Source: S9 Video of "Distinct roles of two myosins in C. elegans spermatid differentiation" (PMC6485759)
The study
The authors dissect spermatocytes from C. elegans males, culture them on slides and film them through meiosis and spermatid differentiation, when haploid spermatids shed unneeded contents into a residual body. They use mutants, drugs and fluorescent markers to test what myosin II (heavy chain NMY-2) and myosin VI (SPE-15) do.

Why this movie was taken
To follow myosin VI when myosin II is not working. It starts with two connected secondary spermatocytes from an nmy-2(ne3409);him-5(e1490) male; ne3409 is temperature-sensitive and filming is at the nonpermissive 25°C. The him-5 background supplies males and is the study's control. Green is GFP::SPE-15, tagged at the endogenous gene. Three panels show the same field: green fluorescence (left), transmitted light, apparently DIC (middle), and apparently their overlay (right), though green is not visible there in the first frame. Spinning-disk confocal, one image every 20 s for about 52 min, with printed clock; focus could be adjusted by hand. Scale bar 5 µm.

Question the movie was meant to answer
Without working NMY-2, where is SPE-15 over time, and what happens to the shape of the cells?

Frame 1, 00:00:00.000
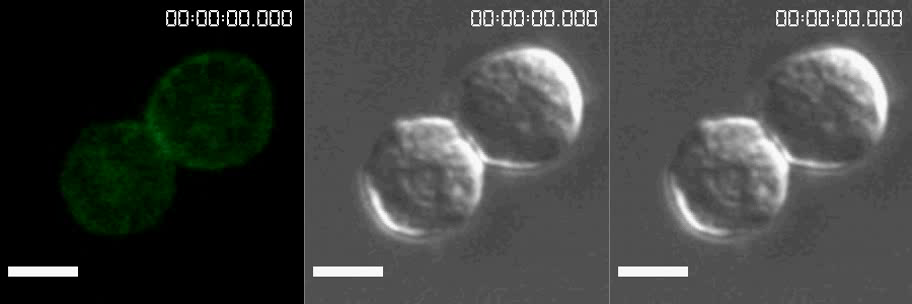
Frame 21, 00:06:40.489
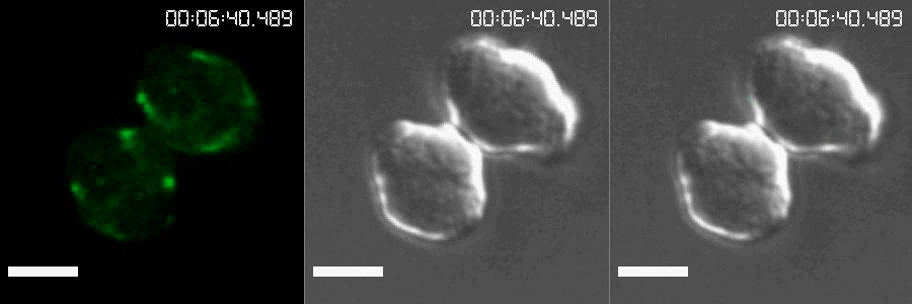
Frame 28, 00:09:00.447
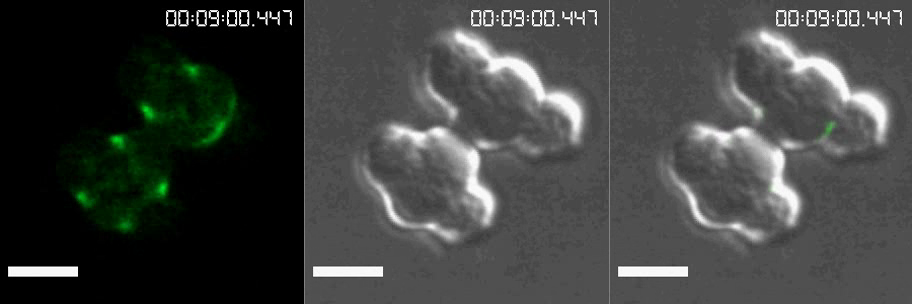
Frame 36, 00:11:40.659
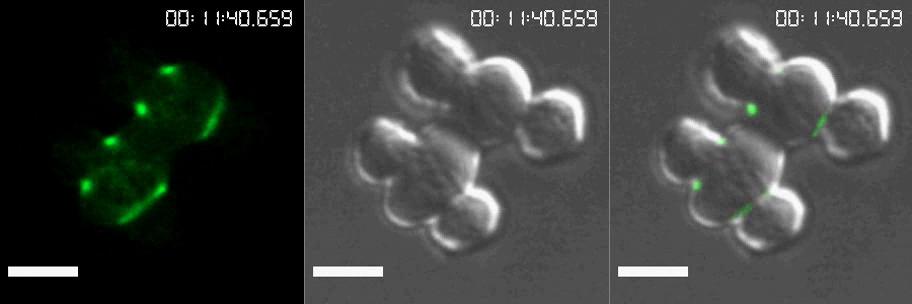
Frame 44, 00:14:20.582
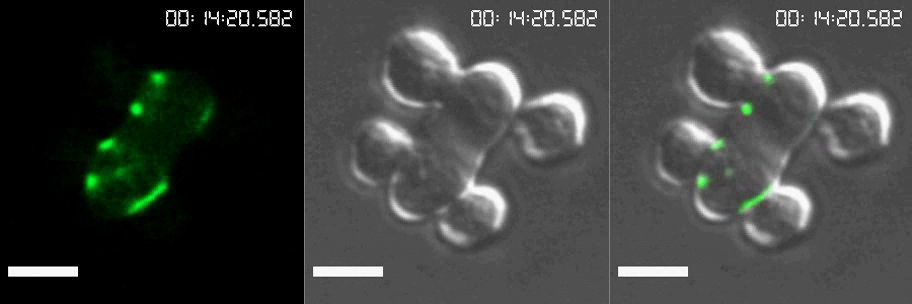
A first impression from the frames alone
SPE-15 is depleted from the future buds while the necks are still wide open. Seen: from about 6:40 to 7:20 the GFP::SPE-15 outline of the upper cell no longer fills the end that is starting to dent. By 8:40 to 10:20 the end lobes of both cells are much darker than the central bodies, though the lobes are still broadly continuous with them. Established: a freely diffusing protein would equilibrate across a cytoplasmic opening several micrometres wide within seconds. Inference: narrowing of the necks cannot by itself explain the partition. SPE-15 is probably retained by binding in the middle (actin is the likely partner), moved there by its motor activity, or excluded by organelles packed into the lobes. Full NMY-2 activity may not be needed for this first sorting step. The background suggests NMY-2 contributes to sorting, so early and nearly complete exclusion deserves a second look.

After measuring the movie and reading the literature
Myosin VI may thin early in sperm buds
In one recording of worm sperm precursors lacking working myosin II, myosin VI fades from all four buds, but only one bud is both clearly dim and seen with its neck still open, and that bud was barely dimmer than the same region before budding, so most of what is seen is the myosin VI movement the paper already describes.

When these spermatocytes bud, myosin VI should gather at the boundary and central body. The reader's point was that in the myosin II mutant it leaves the ends too early for a closing neck to be the reason. The decisive tests, a z-stack and an inert soluble marker, cannot be run: this movie is one plane, and none of the five others opened has an inert tracer.

What is seen: foci gather at future boundaries from about frame 18, and all four buds are dim by frames 34–48. Early strong dimming in a neck visibly open in section is found in one of four buds. The lower-right bud has 0.33–0.51 of the body signal at frames 21–28, with its foci 5.3–3.6 µm apart.

Several measurements go against a strong claim. The same discs on round, undivided cells already read 0.5–1.1, and the lower-right region read 0.52, 0.75 and 0.26 at frames 10, 14 and 19, before it dented. The upper-right bud is darker (0.10–0.28 from frame 23), but its neck is a continuous bar from frame 25, as an off-centre cut through a ring would give. The upper-left bud brightens between frames 25 and 28, from 0.43 to 0.89, and the lower-left reads 0.77–0.99 at frames 21–28; only discs placed further out read lower. The display clips black, which exaggerates contrast.

Controls differ from each other. In S14, three of four buds are dimmer than the residual body at necks of 3.6–4.9 µm; the fourth is not. In S8, four of four buds begin brighter than the residual body and all are dimmer only by frame 66; its necks were not measured. Early dimming is therefore not a peculiarity of the mutant, and no second mutant movie exists.

The diffusion argument holds for a free protein. SPE-15 lies on the cortex with actin (S6 Fig), and the paper reports that it moves from pole to boundary, unaffected in nmy-2 (Fig 2G is this recording). Ribosomes also clear from nmy-2 buds (Fig 3C), and are centre-rich even without SPE-15, so general sorting or crowding may add. Mechanism is untested.

I conclude that relocation independent of full NMY-2 activity is the paper's own claim. What is left, cytosolic partition across an open neck, rests on one bud in one movie and is not clearly beyond its baseline.

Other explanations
1. Optical section as main cause of the early dark look (about 25%, and very likely a contributor). For: the darkest bud has a bar-like neck (0.95–1.60); lower-right reads 0.26 before denting; DIC focus differs between buds. Against: lower-right has a two-focus neck at 21–28; all 4 buds end dim with sharp DIC. A tilted or filled ring could also make the bar.
2. Volume exclusion by nucleus, mitochondria and fibrous bodies in the buds (plausible contributor, about 25%, overlapping with the main account). For: dark holes in control cytosol; mitochondria enter nmy-2 buds; RPL-5::GFP clears from buds in control and in nmy-2 (Fig 3C). Against: S8 buds first have more signal than the residual body; ribosomes are not an inert tracer.
3. Retention of cytosolic SPE-15 in the body by a binding partner: compatible, untested.
4. Neck narrowing as the cause of first dimming: under 10% where dimming is real at 3.6–5.3 µm; may deepen late loss.
5. Bleaching or compression: under 5%; total signal steady.

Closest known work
Nearest: PMC6485759 (opened at passages), same recording: SPE-15 leaves the poles for the boundary without NMY-2, together with budding. Left as new: only the timing of cytosolic loss relative to an open neck, resting here on 1 of 4 buds and not clearly beyond baseline.
PMC8021524 (opened at passages): review restating that model; no timing against neck width in those passages.
PMC11040104 (opened at passages): SPE-15/HUM-3 motor properties and expression; cites Kelleher et al. 2000 for asymmetric segregation. Kelleher 2000 was not read.
PMC9713428 (not opened; abstract opening only): asymmetric organelle partitioning in Auanema spermatocytes.

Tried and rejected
Automatic DIC bud-edge detection failed (crash in a check, zero lengths); only gaps and profiles used from a check. Automatic refinement of foci failed on the upper-right bar (0.8–2.5 µm in a check, against hand marks of 3.1–4.2). Bleaching, repeated frames and panel offset (305 px) do not explain the pattern. S11 Histone::GFP rejected as a tracer: nuclear. S12 (RPL-5::GFP, spe-15): centre-rich ribosomes with cortical signal kept in buds, so some sorting across broad connections occurs without SPE-15; looked at only, not measured. S3 likewise not measured.

